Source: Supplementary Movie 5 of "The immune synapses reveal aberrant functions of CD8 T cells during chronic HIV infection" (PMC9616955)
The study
The authors place human CD8 T cells, purified from the blood of HIV-negative donors and of people living with HIV (treated or untreated), on glass-supported planar lipid bilayers that mimic a target cell surface, and film the contact each cell makes. The donor group of the cell in this movie is not stated.

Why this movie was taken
It is one of a set of examples describing the contact between a single CD8 T cell and the bilayer. The bilayer carries fluorescent anti-CD3 antibody (green), which binds the T-cell receptor/CD3 complex, and fluorescent ICAM-1 (blue), the ligand of the integrin LFA-1; local brightening means the ligand has accumulated there. Interference reflection (IRM) is in red: areas of tight cell-bilayer contact appear dark on the lighter red background. Single overlay panel of confocal and IRM images, 37 °C, one image every 2 min for 30 min (16 frames). No clock or scale bar is visible in the frames supplied.

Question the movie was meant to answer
How do the contact area, the ICAM-1 and the anti-CD3 signals of this cell behave over time, in shape, position and arrangement?

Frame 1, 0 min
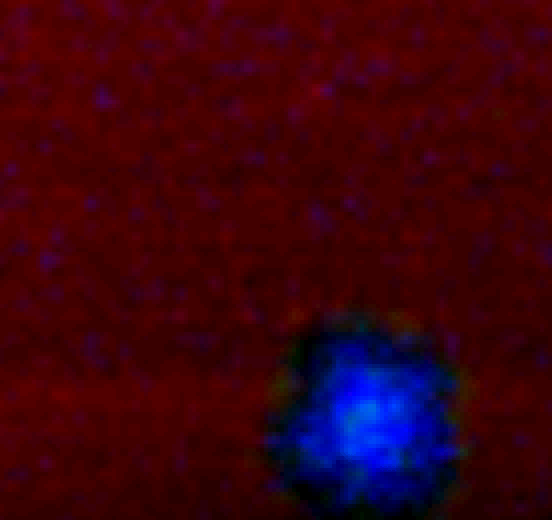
A human CD8 T cell is gripping an artificial target membrane in which the ligands can diffuse, so any accumulation reflects receptors on the cell binding and moving them. Two receptor systems are engaged: TCR/CD3, which binds the anti-CD3 antibody and triggers activation, and the integrin LFA-1, which binds ICAM-1 and supplies adhesion. In mature synapses described in other work, TCR signalling activates LFA-1, and centripetal actin flow then sorts TCR clusters into a centre surrounded by an LFA-1 ring that can confine granule release. If the symmetry breaks, T cells instead tend to crawl, forming a motile kinapse. The movie asks which arrangement this cell builds and whether it holds it.

At this first time point the cell has already spread and adhered, because a roughly round footprint of tight contact, cut off on one side by the field, darkens the IRM signal. LFA-1 has captured much ICAM-1, far above the sparse specks on the free bilayer, but it is densest in the middle and patchy outward, with no ring. Anti-CD3 is barely gathered: a faint central signal overlaps the densest ICAM-1, and weaker signal extends over the whole contact to its rim, with essentially none on the free bilayer. TCRs are therefore probably binding antibody across the footprint before it is centralised. Adhesion is well ahead of visible TCR clustering, and the two are not yet segregated, probably an early contact.

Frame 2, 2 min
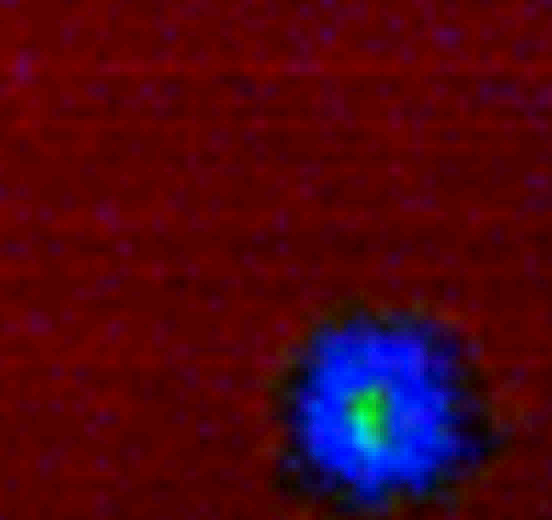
The T cell has now gathered its TCR/CD3 complexes into a central cluster and begun to sort them from the integrin. Within 2 min the faint central anti-CD3 signal has become a compact, elongated patch, with no comparable clusters elsewhere. Weak anti-CD3 has also risen across the rest of the contact, by roughly 40%, so TCRs outside the centre are binding antibody too and could supply the cluster. They were probably carried inward by actin flow and dynein, as in other T cells, but a 2 min interval is too long to show them travelling, so capture directly at the centre remains possible.

LFA-1 now holds ICAM-1 more evenly, and it encloses the cluster on every side, consistent with TCR signalling raising integrin activity. ICAM-1 is low in one part of the cluster but still overlaps anti-CD3 in the other, so the ring is closed but its centre is only partly cleared: a bull's-eye synapse with incomplete segregation. The footprint has spread to one side, where its tight contact reaches furthest beyond the ICAM-1-rich zone. That could be a spreading lamellipodium or the start of asymmetry; one frame cannot decide.

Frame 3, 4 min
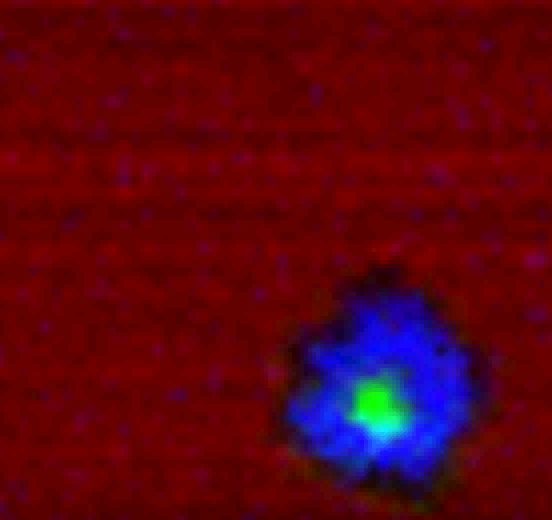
The T cell keeps drawing TCR/CD3 into one central cluster while its contact starts to shift. The anti-CD3 patch has become broader, brighter and less elongated, while the weak anti-CD3 signal over the rest of the contact has begun to fall. That pairing suggests engaged receptors are being moved inward, probably by actin transport, though the travel itself is not resolved. LFA-1-bound ICAM-1 still encloses the cluster on all sides but overlaps its same side, so the bull's-eye is closed but incompletely sorted.

At the edge, the cell has pushed tight contact outward in a new direction as a blunt protrusion whose tip holds little ICAM-1, so spreading there seems to precede integrin accumulation. The opposite edge has withdrawn at the same time, by somewhat more than the front gained. The wide ICAM-1-poor margin seen at 2 min has narrowed, partly because ICAM-1 now reaches closer to that edge, so it looks like transient lamellipodial activity rather than a committed leading edge. The cluster has shifted by about a quarter of its width, partly toward the protrusion. This is a first hint of displacement, but one small step is not yet crawling.

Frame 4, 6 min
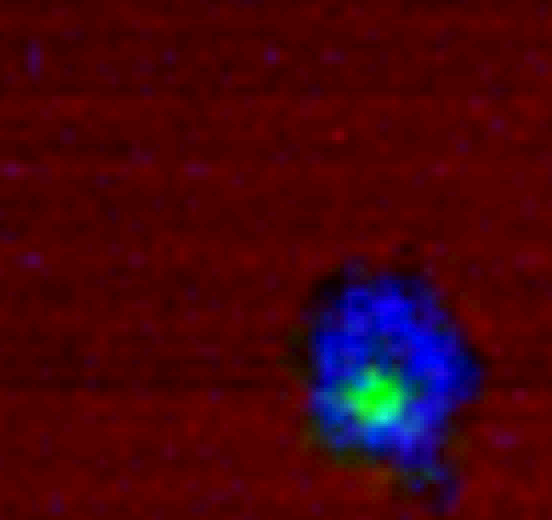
The T cell is starting to break the symmetry of its contact, mainly by withdrawing one side. The edge nearest the TCR cluster has drawn back, shrinking the footprint by about a tenth and leaving a narrow strand that still holds some ICAM-1, probably a retraction fibre anchored by LFA-1. On the opposite side, ICAM-1 now extends into the protrusion seen at 4 min, supporting the idea that spreading precedes integrin engagement, and a fresh ICAM-1-poor margin of tight contact has opened beside it.

The anti-CD3 cluster has not visibly grown, but the weak anti-CD3 elsewhere in the contact has halved, so the periphery is being cleared of engaged TCRs; the saturated cluster signal could hide their arrival. The cluster has again shifted by about a fifth of its width away from the withdrawing edge, more slowly than that edge, so it is now off-centre. LFA-1-bound ICAM-1 still encloses it and overlaps it about as much as before. ICAM-1 has become dimmer and gappier, perhaps as bonds turn over during remodelling, though the IRM background darkened as well, so focus or illumination could contribute. This polarity could precede a motile kinapse, but the displacement is still small.

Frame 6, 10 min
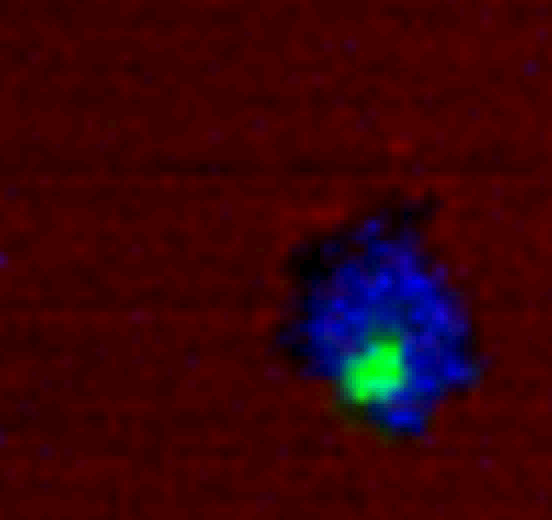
The T cell is now polarising more decisively, extending its contact away from the TCR cluster and withdrawing on the cluster's side. The rear strand seen at 6 min was lost first. Later in the interval, the opposite edge advanced as a pointed, ICAM-1-poor zone of tight contact, probably an actin-driven lamellipodium, with sparse ICAM-1 following behind it. A sideways margin that opened meanwhile was withdrawn, so the cell is testing several directions.

The anti-CD3 cluster brightened only slightly and moved forward by about a fifth of its width in each 2 min step, much less than the final advance of the front. It now abuts the retracting boundary, where almost no ICAM-1 lies outside it. LFA-1-bound ICAM-1 still enclosed the cluster at 8 min, so the ring has only now broken open, on the cluster's rear flank, into a crescent. The bull's-eye was thus formed and then lost as the cell polarised. The weak anti-CD3 over the rest of the contact has nearly disappeared, as expected if peripheral TCRs have been collected or released. ICAM-1 is also more granular and dimmer, suggesting weaker or redistributed LFA-1 adhesion, although bleaching or focus could contribute, since the ICAM-1 specks on the free bilayer faded too. This looks like an early kinapse-like transition, but the displacement is still too small to establish sustained crawling.

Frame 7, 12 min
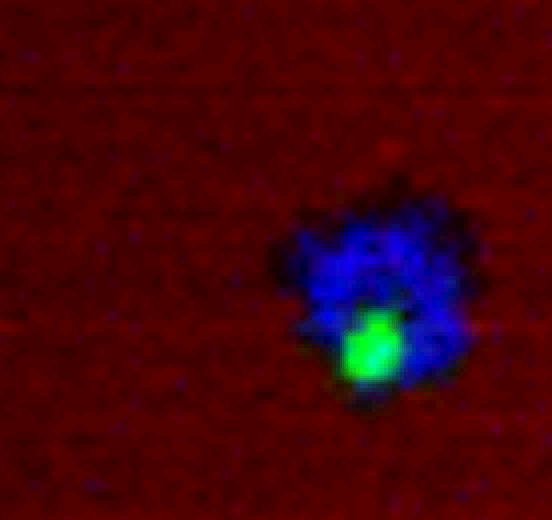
The T cell is now shifting its whole contact forward, with the TCR cluster carried along at the rear. The ICAM-1-rich lobe behind the cluster has been withdrawn, leaving only a faint patch of tight contact, probably a trailing remnant. The pointed protrusion of 10 min has given way to a broad front: ICAM-1 fills more of this region, and new ICAM-1-poor margins flank it on both sides. This again fits spreading first and LFA-1 engagement after. Gain at the front and loss at the rear are now almost equal, which is translocation rather than spreading or shrinking.

The anti-CD3 cluster has moved more than a third of its width in the same direction as before, its largest step so far, and remains compact, with a short extension pointing forward. This strengthens the kinapse-like reading, though the movement is slow and the cluster could be dragged by rear contraction or carried by actin flow.

LFA-1-bound ICAM-1 arches around the cluster's front and sides but is still open behind. It looks brighter and more continuous, but the IRM background brightened at the same moment, so focus or illumination may explain much of this. The brightness alone therefore does not show renewed LFA-1 binding, nor does it exclude some earlier bleaching.

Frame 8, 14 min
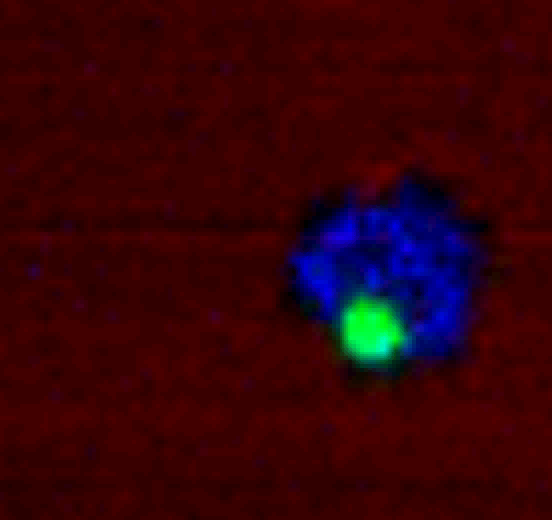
The T cell takes another step in the same direction, with front and rear contributing about equally. The contact edge behind and beside the TCR cluster has withdrawn, including most of the trailing remnant seen at 12 min. The front has advanced by a similar area, most strongly toward one flank, where ICAM-1 is sparse. The other flank's ICAM-poor margin has pulled in. The footprint therefore keeps nearly the same size while it moves, which probably means that lamellipodial protrusion and actomyosin contraction at the rear are balanced.

The anti-CD3 cluster has moved forward by about a third of its width, keeping roughly in step with the rear edge. Its forward extension is gone, perhaps merged into the cluster. This supports slow, kinapse-like movement with the TCR cluster kept at the back.

LFA-1-bound ICAM-1 is thinned just ahead of the cluster, leaving a stronger arc along the sides, still open behind. The overall dimming matches a darker IRM background and may be focus or illumination, but the uneven thinning suggests real redistribution.

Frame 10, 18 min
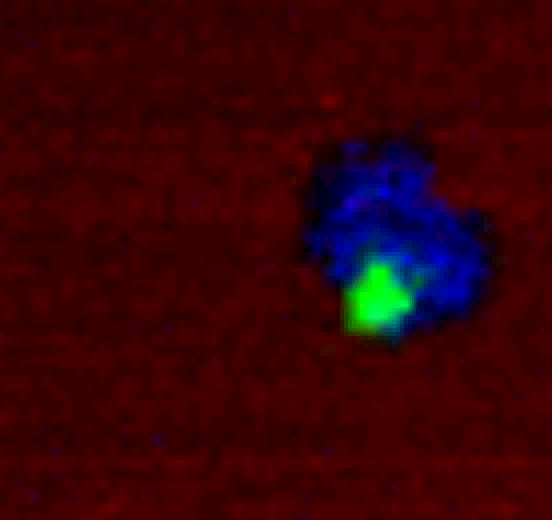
The T cell now shows sustained, slow crawling, alternating between withdrawal and protrusion. By 16 min withdrawal dominated: the rear and flanks pulled in and the footprint shrank by about an eighth, while the front made a modest advance as an ICAM-1-filled dome. By 18 min protrusion dominated, and the front split into a forward lobe and a flank lobe as contact between them was withdrawn. ICAM-1-poor margins border both lobes, so the lamellipodium is probably still exploring more than one direction.

The anti-CD3 cluster moved forward by about a quarter of its width in each 2 min step, and the rear contact withdrew almost to its edge. This steady, repeated displacement makes the kinapse reading much firmer, although dragging by the rear and transport by actin flow remain indistinguishable. The cluster now tapers forward, with a faint anti-CD3 satellite beside it: either newly engaged TCRs arriving or a fragment separating.

LFA-1-bound ICAM-1 filled the gap ahead of the cluster, so the thinning seen at 14 min was transient. The signal then dimmed again along with the IRM background, so that dimming need not mean lost adhesion. The LFA-1 zone remains open behind the cluster.

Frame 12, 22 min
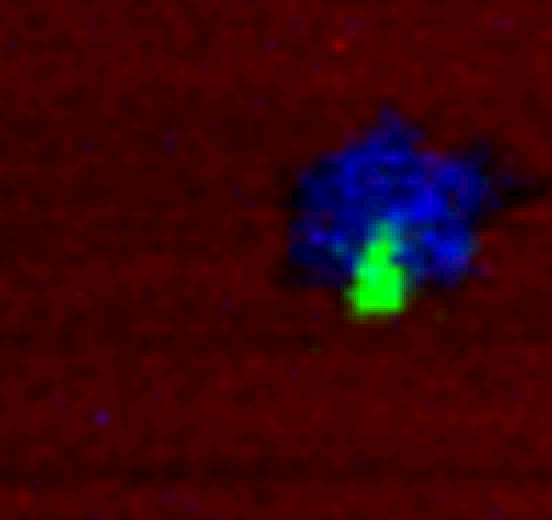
The T cell keeps crawling slowly, and its contact is becoming a front-to-back fan with the TCR cluster as its tail. The edge first withdrew further between the forward and flank lobes, and the flank lobe shrank. The cell then refilled this notch with LFA-1-bound ICAM-1, so the two lobes rejoined as one broad front. A short tip now leads it, and a thin, ICAM-1-poor strand of contact reaches out from one flank, probably an exploratory protrusion.

The anti-CD3 cluster advanced by about a fifth of its width per step, slightly slower than before. Its rear half now projects behind the ICAM-1 zone, because the contact beside it withdrew further than the cluster moved. The membrane there is still in tight contact, as the IRM stays dark under most of the cluster, so TCR bonds probably hold this uropod-like rear down without much LFA-1. The cluster has stretched forward, as if pulled or joined by incoming TCRs. The flank satellite was a distinct spot at 20 min; at 22 min a fainter spot lies further out on that flank and another on the opposite side, and it is unclear whether any is the same object. A few very faint anti-CD3 specks now sit on bilayer the cell has vacated, possibly traces left behind. LFA-1 and TCR are thus arranged front to rear, with no ring.

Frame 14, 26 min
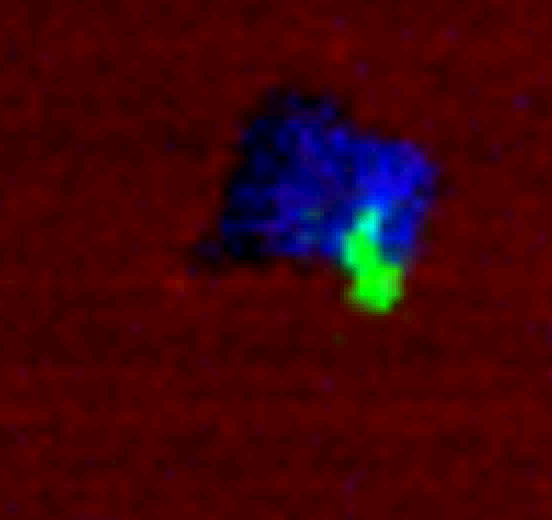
The T cell is turning: its lamellipodium has swung toward the flank opposite the strand seen at 22 min, while its TCR-rich tail stays almost in place. That strand withdrew by 24 min, fitting an exploratory protrusion, as a wide ICAM-1-poor margin opened on the other flank. By 26 min this side had become a broad, fairly straight leading edge with sparse ICAM-1 behind it, and the former forward tip was gone. LFA-1-bound ICAM-1 is now strongest toward the trailing side, near the cluster, probably because bonds accumulate in older contact.

The anti-CD3 cluster's rear barely moved, so its steady forward steps have stopped even though the ICAM-1-rich contact travelled. The cluster instead elongated, then bent, its ICAM-1-overlapping front half shifting toward the new leading edge. Its rear half lies outside the ICAM-1 zone but still over tight contact, so it is probably held to the bilayer by TCR-antibody bonds while the turning cytoskeleton pulls the front; shedding of TCR-bearing membrane is possible but unproven. A separate anti-CD3 spot brightened on the trailing flank at 24 min and was gone by 26 min as that contact withdrew, while faint spots persisted on the new front's side without clearly approaching the cluster. None of these demonstrates inward TCR transport.

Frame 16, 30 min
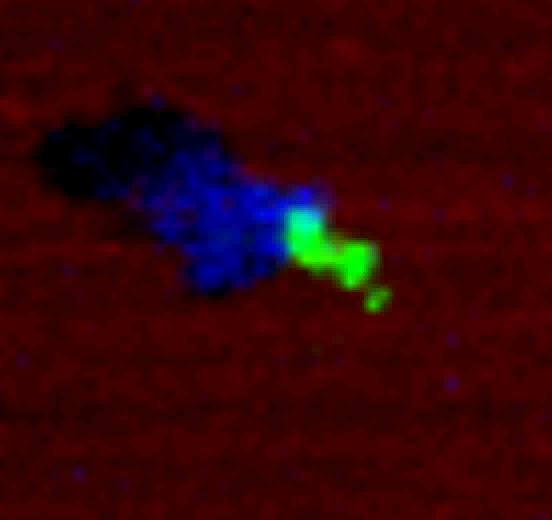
The T cell has completed its turn and is crawling faster, stretching its TCR-rich tail and leaving a piece behind. By 28 min the earlier forward corner had withdrawn and a hooked, ICAM-1-poor protrusion had shot out toward the new flank, joined by a narrow neck. By 30 min LFA-1-bound ICAM-1 occupied the region behind a redirected, broader front, the old trailing adhesion was released, and over half of the footprint was new contact. Protrusion thus came first, with most rear withdrawal following, probably by actomyosin contraction. The contact's centre moved about three times faster over these 4 min than during the crawl from 10 to 22 min.

The anti-CD3 cluster's front half travelled with the contact while its rear lagged, drawing it into a dumbbell whose rear end keeps its own small spot of tight contact. A small fragment split off by 28 min and stayed fixed on the bilayer as the cell moved away, without tight contact above it. This strengthens the shedding suggested at 26 min: T cells in kinapse, including human CD8 cells, leave trails of TCR-enriched vesicles on such bilayers (PMC5775504, PMC6748831), though a membrane tether could remain.

Over 30 min, a transient bull's-eye, with its LFA-1 ring closed only for the first minutes, became a motile kinapse with ICAM-1-poor front, ICAM-1-rich middle and TCR-rich rear.

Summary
The CD8 T cell engages the bilayer through TCR/CD3, which binds anti-CD3, and LFA-1, which binds ICAM-1. Their arrangement reflects a contest between symmetric, inward sorting and polarised movement. At 0 min the cell was already adherent, with abundant central ICAM-1 and only weak anti-CD3 across the contact. By 2 min TCRs had formed one central cluster enclosed by LFA-1-bound ICAM-1, a bull's-eye whose centre was only partly cleared. The cluster grew most by 4 min, and the weak peripheral anti-CD3 faded between 2 and 10 min, as expected if TCRs were drawn inward. From 4–6 min the rear edge withdrew faster than the cluster shifted, leaving the cluster off-centre, and at 10 min the ring opened behind it. Between 10 and 22 min the cell crawled slowly, with the cluster following at its rear. By 26 min the front had turned. By 30 min the cell had moved about three times faster, with an ICAM-1-poor front, an ICAM-1-rich body and a stretched TCR tail that had left a fragment behind. Actin protrusion and actomyosin contraction probably drive this, but neither was imaged.

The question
The movie answers this clearly for shape, position and arrangement in this one cell. Its contact changed from roughly round (0 min) to lobed and fan-shaped (12, 22 min), then elongated (30 min), while its centre moved more than one contact diameter and its area stayed within about a fifth of its typical value. ICAM-1 went from centrally enriched to a closed zone around the cluster (2–8 min), an open arc (10–12 min) and a mid-body band (30 min). Anti-CD3 formed one compact central cluster that became a trailing, dumbbell-shaped tail. Intensity is answered only partly: anti-CD3 is saturated from 4 min, early ICAM-1 is partly saturated, and later ICAM-1 brightness rises and falls with the IRM background. Mechanism, donor group and killing function are not addressed.

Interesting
First, an anti-CD3-positive fragment separated by 28 min and stayed behind, and very faint anti-CD3 specks lay on vacated bilayer from 18 min but not on bilayer the cell never covered. They could be shed TCR-bearing vesicles, tethered membrane pieces or antibody pulled off the cell. Vesicle trails are known from kinapses in other work (PMC5775504, PMC6748831). Separation of the fragment is fairly certain, its nature is not. A membrane dye with labelled TCR, then electron microscopy, would distinguish these.

Second, new contact was repeatedly ICAM-1-poor before ICAM-1 filled it: freshly gained contact usually held less than half the ICAM-1 of older contact, least of all in the protrusion at 28 min. LFA-1 may be engaged only after actin-driven spreading. I am moderately confident of the order, since sampling is every 2 min. Faster imaging with labelled actin and an antibody to active LFA-1 would test it.

Third, the bull's-eye was lost when the contact withdrew past one side of the cluster, and that side became the rear. The cluster could mark the future rear or simply be left there. One cell cannot separate these. Tracking many cells with a centrosome marker, and inhibiting myosin II before and after polarisation, could.

